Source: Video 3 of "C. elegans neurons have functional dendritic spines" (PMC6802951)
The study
The authors use light microscopy, electron microscopy, live imaging and genetics in C. elegans to examine small protrusions, which they call spines, on the ventral processes (dendrites) of DD GABAergic motor neurons.

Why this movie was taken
It belongs with live imaging of DD spines using two markers, the actin marker LifeAct::GFP (a separate movie) and cytosolic mCherry (this one), which fills the neuron. Worms (L4 larvae or young adults, no mutation stated) were immobilised with levamisole/tricaine on agarose. Spinning-disk z-stacks (0.5 µm steps) were taken every 3 min, then deconvolved and aligned. Colour shows mCherry intensity, warm for brighter and cold for dimmer. There are two panels, top and bottom, each with its own clock: 0 to 75.1 min (top) and 0 to 30.1 min (bottom). White arrows mark spines; yellow arrows mark other extensions and, in the top panel, a commissure. Scale bars 5 µm.

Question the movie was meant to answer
How do the cytosolic mCherry signal and the shape of the protrusions behave over time, if they change at all?

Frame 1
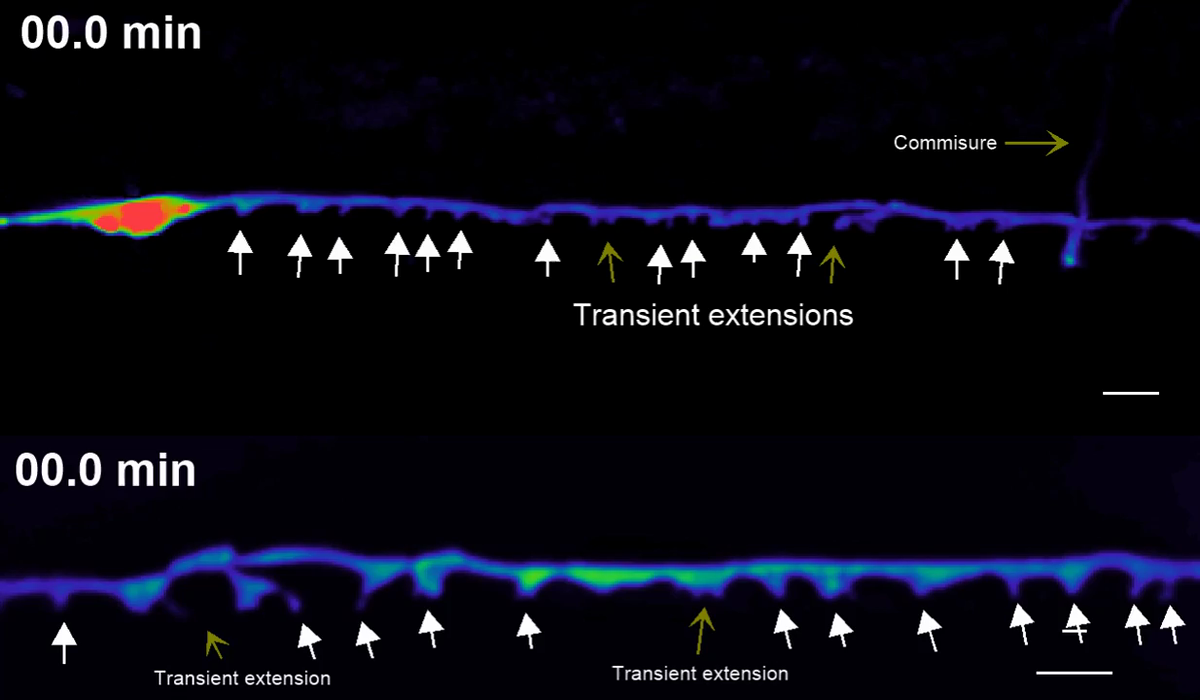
The system is a DD GABAergic motor neuron, which helps the worm bend by relaxing muscle on one side of the body while the opposite side contracts. From other work, mature DD neurons receive acetylcholine from cholinergic motor neurons along the ventral process, then carry the signal through a commissure to the dorsal cord, where they release GABA onto muscle. Spines on the ventral dendrite are candidate sites for receiving that input.

Cytosolic mCherry fills the cell, so its signal mainly reports how much cytoplasm lies at each point, not actin or synaptic activity. The thick soma in the upper panel is therefore by far the brightest part, while the dendrite is a thin cable running from it to the commissure.

At time zero both dendrites already carry many short spines, 13 and 12 of them arrowed, nearly all projecting from the same side. This suggests polarised outgrowth, probably toward presynaptic partners. In the lower neuron, many spines have broad bases continuous with the shaft, while a few finer processes reach further, including a curved one ending in a small swelling. The authors mark some extensions as transient, but a single frame cannot show lifetime. The test is whether spines keep their place and shape over tens of minutes while these other extensions come and go.

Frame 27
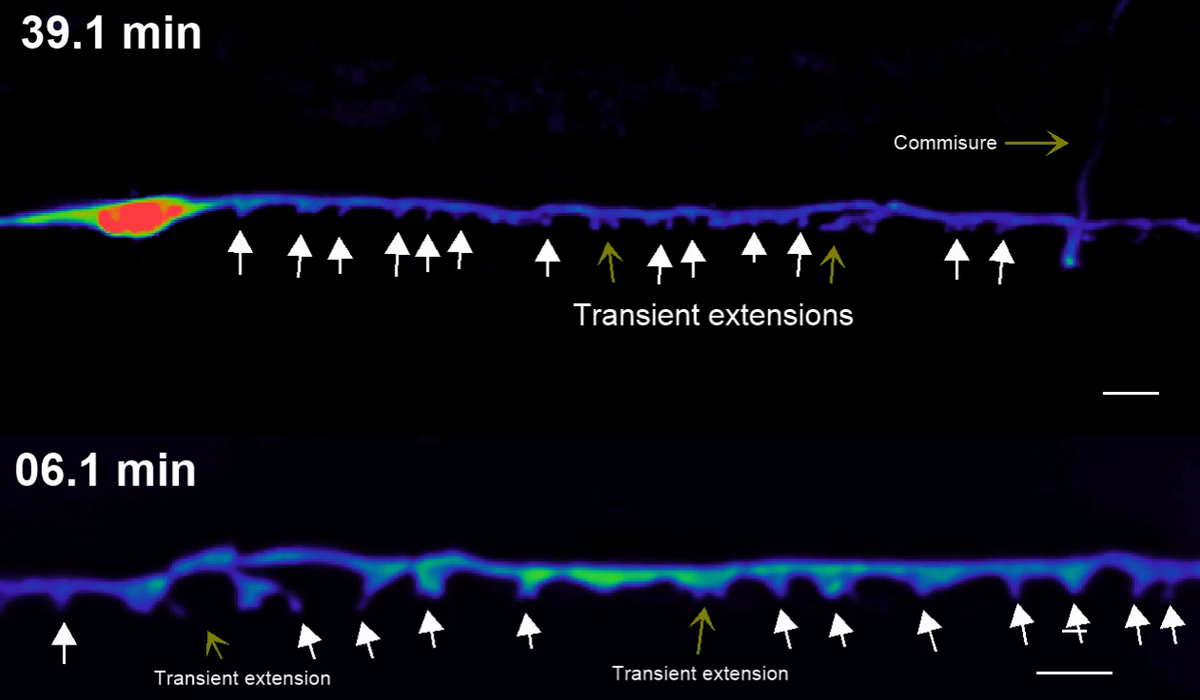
The upper DD neuron is holding its spines in place. Its record jumps from 0 to 36 min, but at 36 and 39 min every arrowed site still has a protrusion at about the same position, with unchanged spacing. Such persistence suggests that most spines are stabilised structures rather than exploratory filopodia, probably by an internal actin scaffold and contact with partners, though mCherry reports neither.

The main exception is the marked extension nearer the commissure. It was still short at 36 min and by 39 min reaches roughly 1 µm further toward the soma as a thin process running along the dendrite. Over the same 3 min, two short processes at the other marked site and a thin spine nearby also lengthen by about 0.3 to 0.4 µm, while broad spines do not. Local membrane outgrowth, probably actin-driven, can therefore occur beside stable spines, although changes at several fine processes at once could partly reflect a small focus shift.

The lower neuron keeps its spines and broad bases over 6 min, too short to judge their long-term stability. Its finer extensions also barely change. mCherry in the spines stays broadly steady, suggesting little change in cytoplasmic volume; the shifting bright patches in the soma lie near display saturation and do not show remodelling.

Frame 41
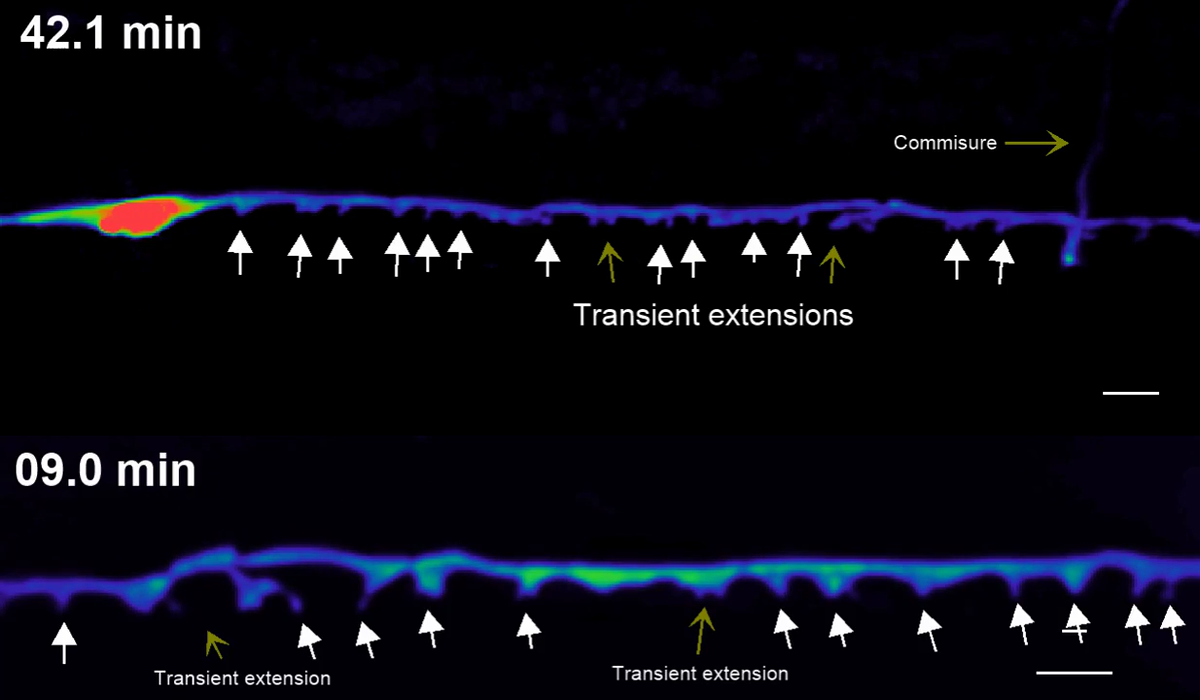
The upper DD neuron now appears to pull back the extension it had sent toward the soma. Between 39 and 42 min its thin tip shortens by roughly 1 µm, close to its reach at time zero, while its thicker base stays on the dendrite. This supports the "transient" label: the process can lengthen and then retract, at about 0.3 µm/min or faster. Such speed fits actin-based protrusion in which filament disassembly or rearward flow outpaces tip growth, probably because the tip found no stabilising contact, but mCherry shows only that cytoplasm has left the tip.

The short processes at the other marked site pull back in the same 3 min, by about 0.3 to 0.4 µm. Broad spines keep their positions and shape, so the change is limited to fine processes, not a shrinkage of the whole dendrite. Its timing at both sites could mean coordinated retraction, or a slight focus shift acting on thin processes.

The lower neuron keeps its spines and broad bases through 9 min. The very faint process at the bend of its dendrite, near a site marked as transient, shortens from about 2 to 1.5 µm, a small change in a signal close to background.

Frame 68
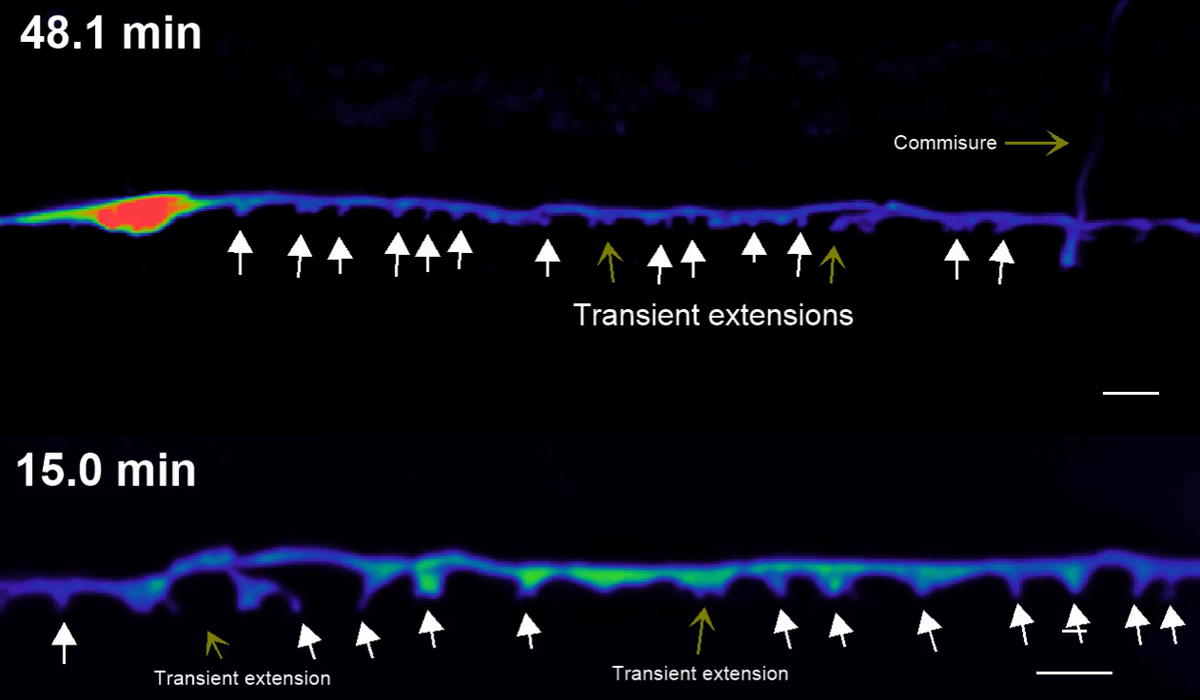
Both DD neurons are in a quiet phase, with no arrowed spine gained or lost over these 6 min. In the upper neuron, the extension that had pulled back toward its base stays short through 48 min, neither regrowing nor disappearing. Its earlier retraction was therefore a brief episode followed by a pause. Probably its actin assembly and disassembly are now roughly balanced, or the remaining base is anchored, but cytosolic mCherry cannot tell these apart.

In the lower neuron, broad-based spines and the finer curved process keep their position and outline through 15 min, so its marked extensions have yet to show clear turnover. One broad spine near the curved process looks brighter at 15 min without changing shape. This might mean that slightly more cytoplasm has entered it from the shaft, but a change seen at a single time point could equally be a focus or deconvolution effect.

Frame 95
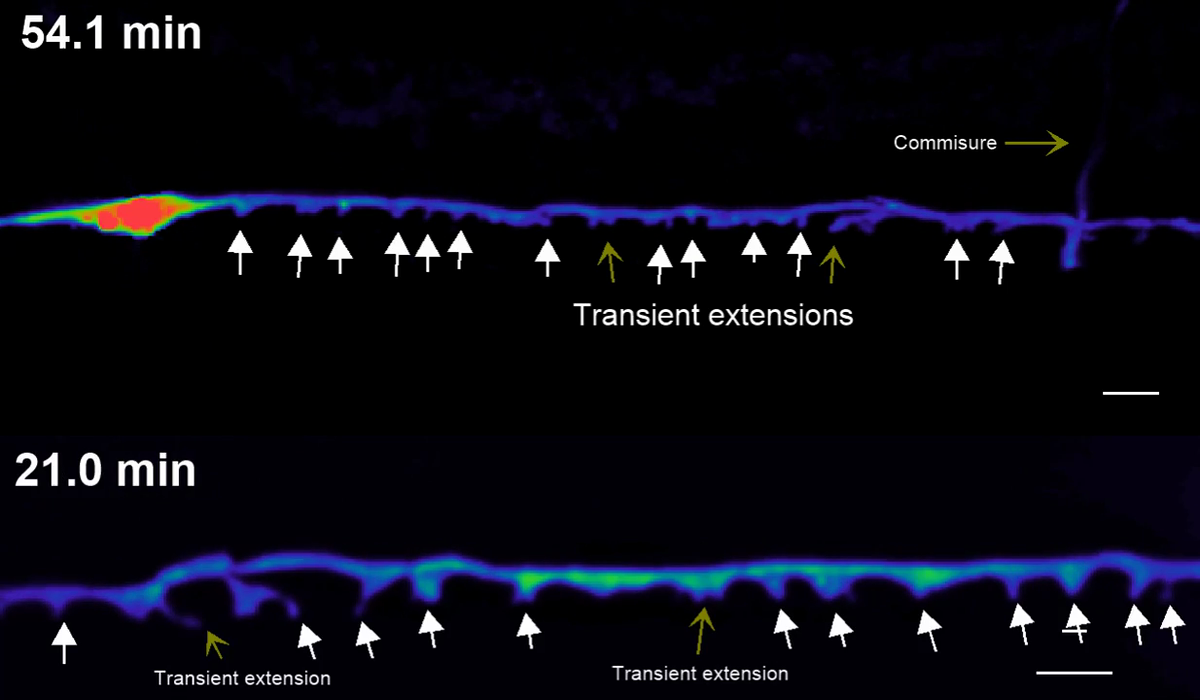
The lower DD neuron now remodels at both sites marked as transient. At the site in the middle of its dendrite, a blunt process reaches about 0.6 µm further out at 18 min and is gone by 21 min, so it lived for minutes at most. At the bend, a faint stub of about 1.5 µm continues by 21 min as a fine, curved process of about 3.3 µm. Growth of at least 0.6 µm/min fits a filopodium-like burst of actin polymerisation with cytoplasm following, and it may be probing for a partner, though no contact can be seen. The bend itself shifts by about 0.3 µm in this interval, so a focus change may have helped a faint process come into view.

The neighbouring spines and older curved process keep their outlines. The broad spine that looked brighter at 15 min has dimmed back to near its earlier level, while another broad spine further along has brightened.

The upper neuron keeps its spines, and its marked extension stays short. By 54 min it has a new thin process, roughly 1.5 µm long, on the opposite side of the dendrite from the spines, where the branch bearing that extension leaves the shaft. A compact mCherry-rich spot also appears in the second spine from the soma at 51 min, and one lies about 2.7 µm further out, at the base of the third spine, at 54 min. If it is one body, it was probably carried outward, as an organelle holding mCherry might be; free cytosol would not stay so compact.

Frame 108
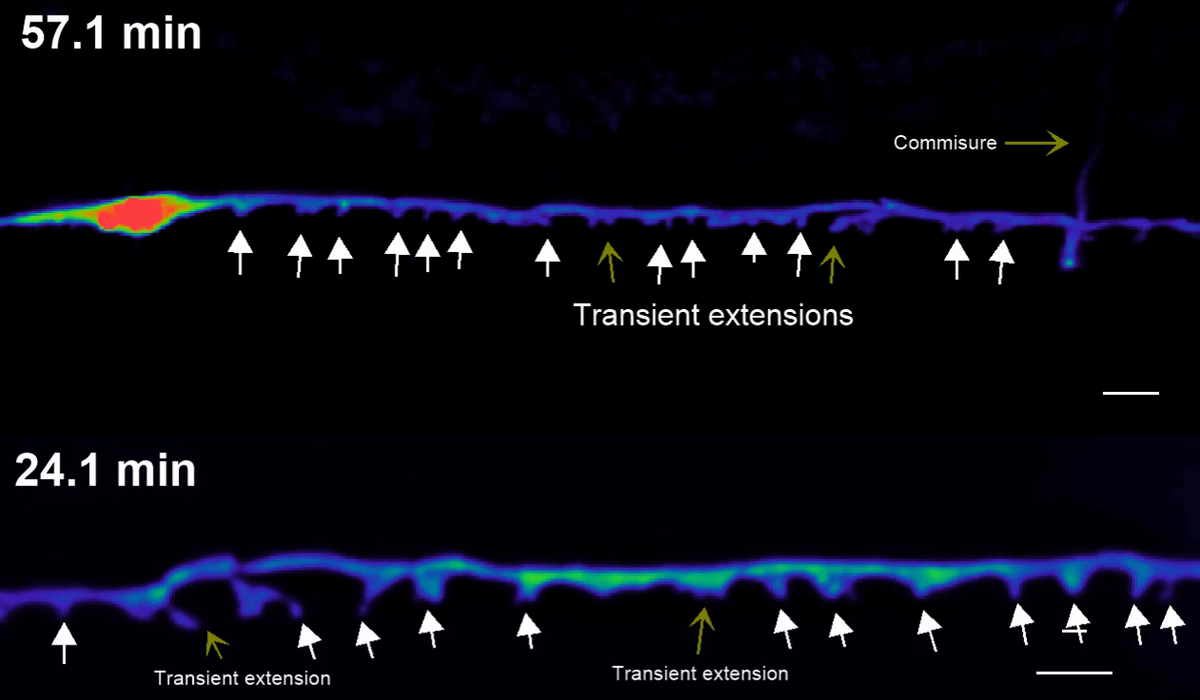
The lower DD neuron appears to be filling its new extension rather than lengthening it further. Between 21 and 24 min the tip stays at about the same reach, to within a few tenths of a micron, while the outer part grows thicker and brighter in mCherry, joined to the bend in the dendrite by a narrower neck. The fast outgrowth has therefore paused. Probably the thin protrusion formed first and more cytoplasm then moved in, widening its end, although a small change in focus could also strengthen the signal of so fine a process. Thickening alone does not show that the extension has become a spine or found a partner; that would require it to persist.

Neighbouring spines and the older curved process keep their positions and outlines. In the upper neuron the arrowed spines persist and the marked extension remains short, but the new process on the opposite side of the dendrite has shrunk to a bump of about half a micron, so it was a brief probe. The mCherry-rich spot now stays at the base of the third spine from the soma, as if its movement had stopped there.

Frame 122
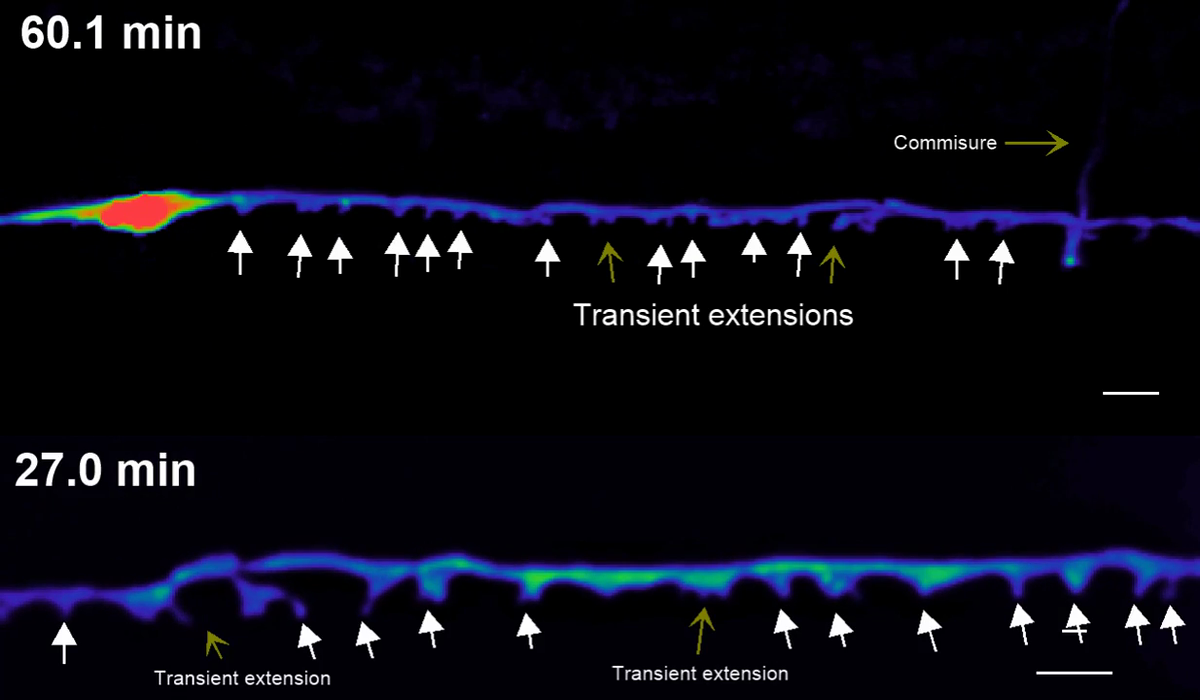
The lower DD neuron partly withdraws its new extension. Between 24 and 27 min the thickened outer part becomes thin and dim in mCherry, and the visible tip pulls back by roughly 0.8 µm, leaving a tapered process of about 2 µm still joined to the bend in the dendrite. The filling seen at 24 min has therefore not held over the next 3 min. Probably part of its actin core disassembled without adhesion or a synaptic contact to hold it, though mCherry shows neither. A small focus shift could exaggerate the thinning, but the older curved process and the spines nearby keep their outlines and signal, which argues for a real, local change.

The upper neuron keeps its arrowed spines through 60 min, and its shortened extension shows no clear regrowth. The brief process on the opposite side of its dendrite is now only a low shoulder, and the mCherry-rich spot remains at the base of the third spine. In both cells, shape change remains confined to a few exploratory processes beside persistent spines.

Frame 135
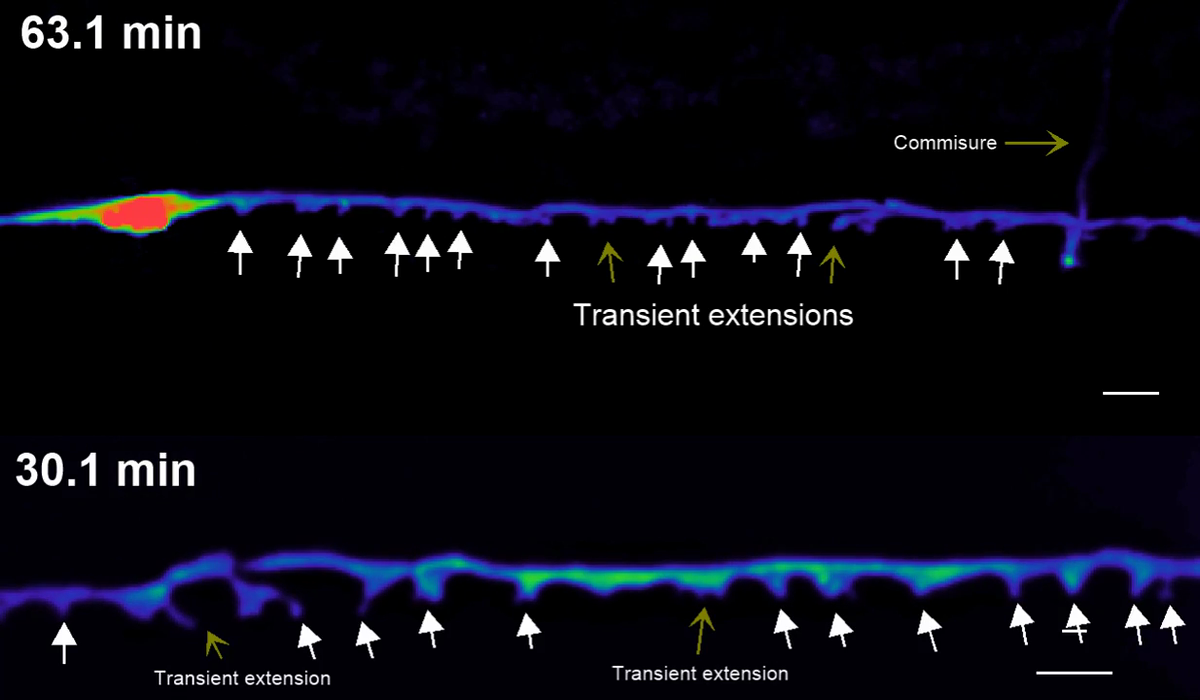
The lower DD neuron is refilling its new extension instead of losing it. Between 27 and 30 min the outer part becomes thicker and brighter in mCherry again, and the tip moves out by roughly 0.6 µm, to slightly short of its reach at 24 min. Probably its actin core persisted or regrew while the tip alternated between advance and withdrawal, as dendritic protrusions do in cultured cortical neurons (PMC7544189). A small focus change could account for much of the brightness swing in so fine a process.

The shaft changes too: about 5 to 6 µm from the extension, beside the stem of the older curved process, its mCherry signal falls by about half on the display scale, after a slight decline at 24 and 27 min. The dendrite may be narrowing there, or that stretch may have tilted out of focus; a break cannot be inferred.

The lower record ends here with the extension still present, about 9 min after its outgrowth, so its disappearance is not shown. Its arrowed spines have kept their sites throughout these 30 min, with only slight variation at their fine tips. The upper neuron keeps its spines and its short extension through 63 min, and its mCherry-rich spot has not moved. Stable spines thus share the dendrite with an extension that changes shape within minutes.

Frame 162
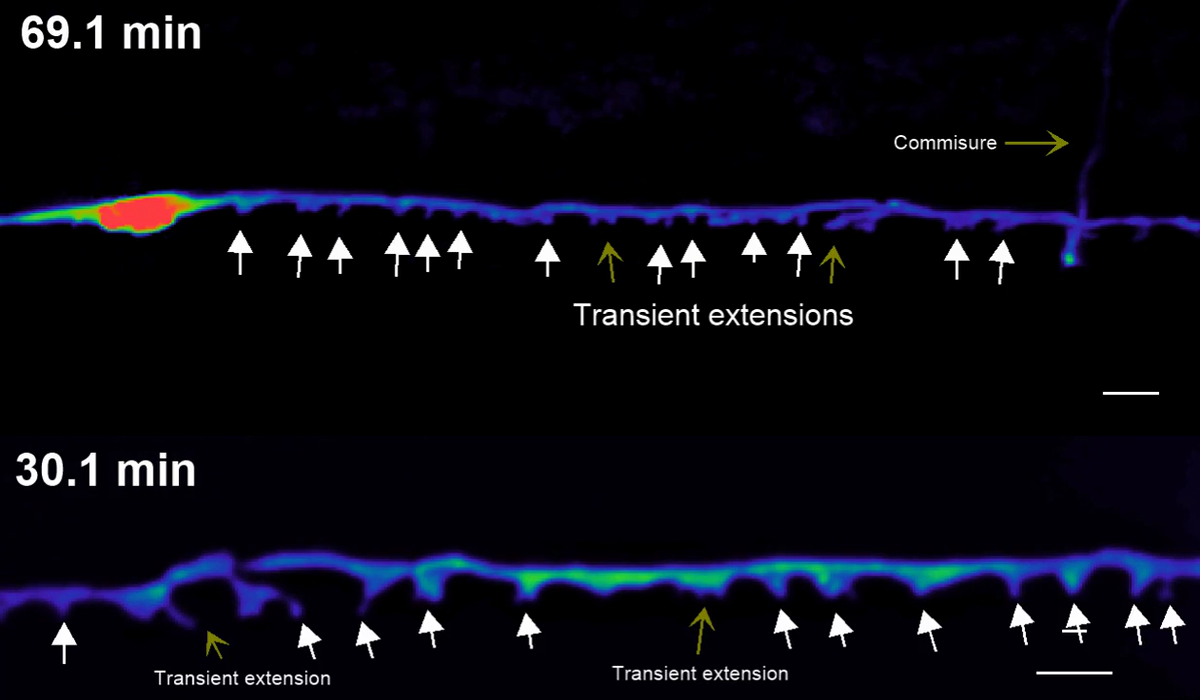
The upper DD neuron appears to be probing again with the extension nearer the commissure, which had stayed short since 42 min. A thin tip reaches toward the soma by about 1.4 µm at 66 min, then draws back by about half by 69 min, remaining roughly 0.7 µm longer than at 63 min. The direction matches the earlier episode, so the retained base may be a site where actin-driven growth can restart, though mCherry shows only where cytoplasm goes. As at 39 min, the short processes at the other marked site lengthen together with it, by about 0.3 µm, and shorten again by 69 min. That repeated pairing could mean a shared burst of outgrowth or a small focus shift at those two times; the length still present at 69 min argues that part of the regrowth is real.

The arrowed spines keep their sites through 69 min. The third from the soma lengthens by about 0.25 µm at its tip at 66 min and largely returns. The mCherry-rich spot at its base, present since 54 min, is gone by 69 min, and the brief process on the opposite side of the dendrite has left no clear trace. Spine persistence in this cell therefore extends well beyond the few minutes over which these features change.

The lower record stopped at 30 min and adds no new evidence.

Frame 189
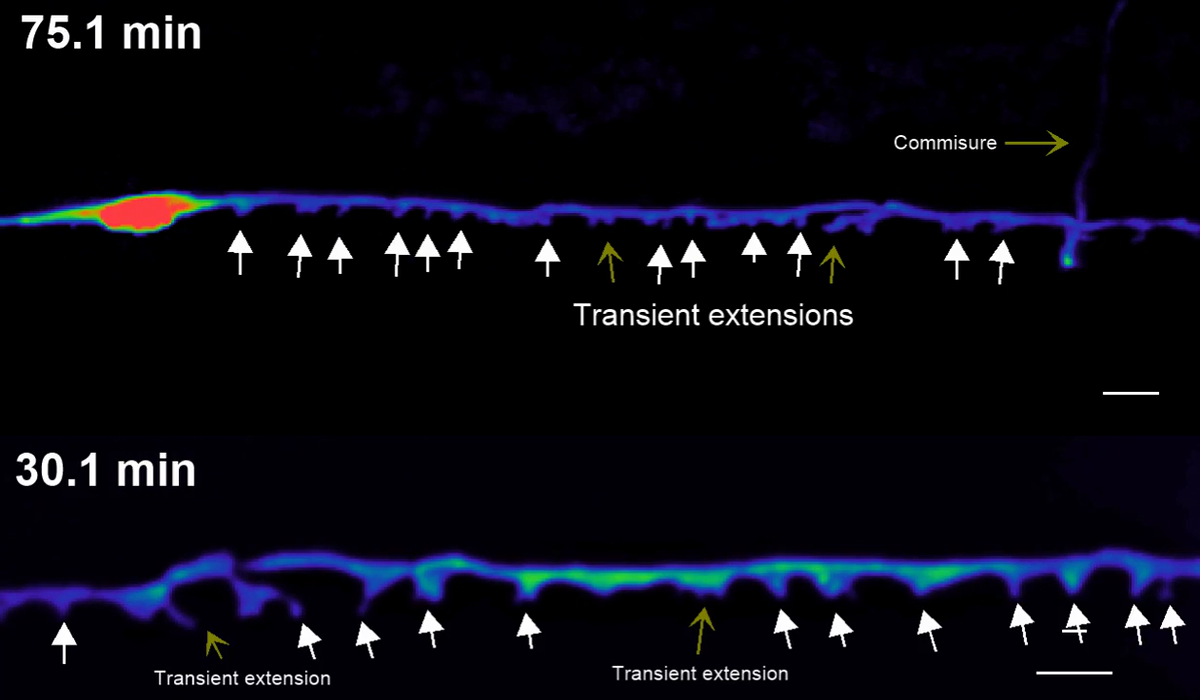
The upper DD neuron ends its record holding its spines in place: every arrowed site still carries a protrusion at 75 min, with no lasting gain or loss. The extension nearer the commissure keeps about the same reach toward the soma from 69 to 75 min, and its outer part looks slightly fuller in mCherry. The renewed outgrowth therefore has not fully withdrawn, but the fuller tip could be a small focus effect. Its actin is probably near balance again, or the tip is briefly anchored; mCherry cannot separate these.

Across the movie, the spines outlast the nearby extensions' changes, which take about 3 to 10 min; they are seen at 0 min and then every 3 min from 36 to 75 min. That fits two populations, stabilised spines and filopodium-like probes, though the movie shows no probe maturing into a spine. It matches other work in which wild-type L4 DD spines were stable over 1 to 2 hours of imaging and their maintenance into adulthood required presynaptic neurexin (PMC8827443). This movie does not itself test turnover over hours, or in unanaesthetised, moving worms. The lower record remains at its 30 min end.

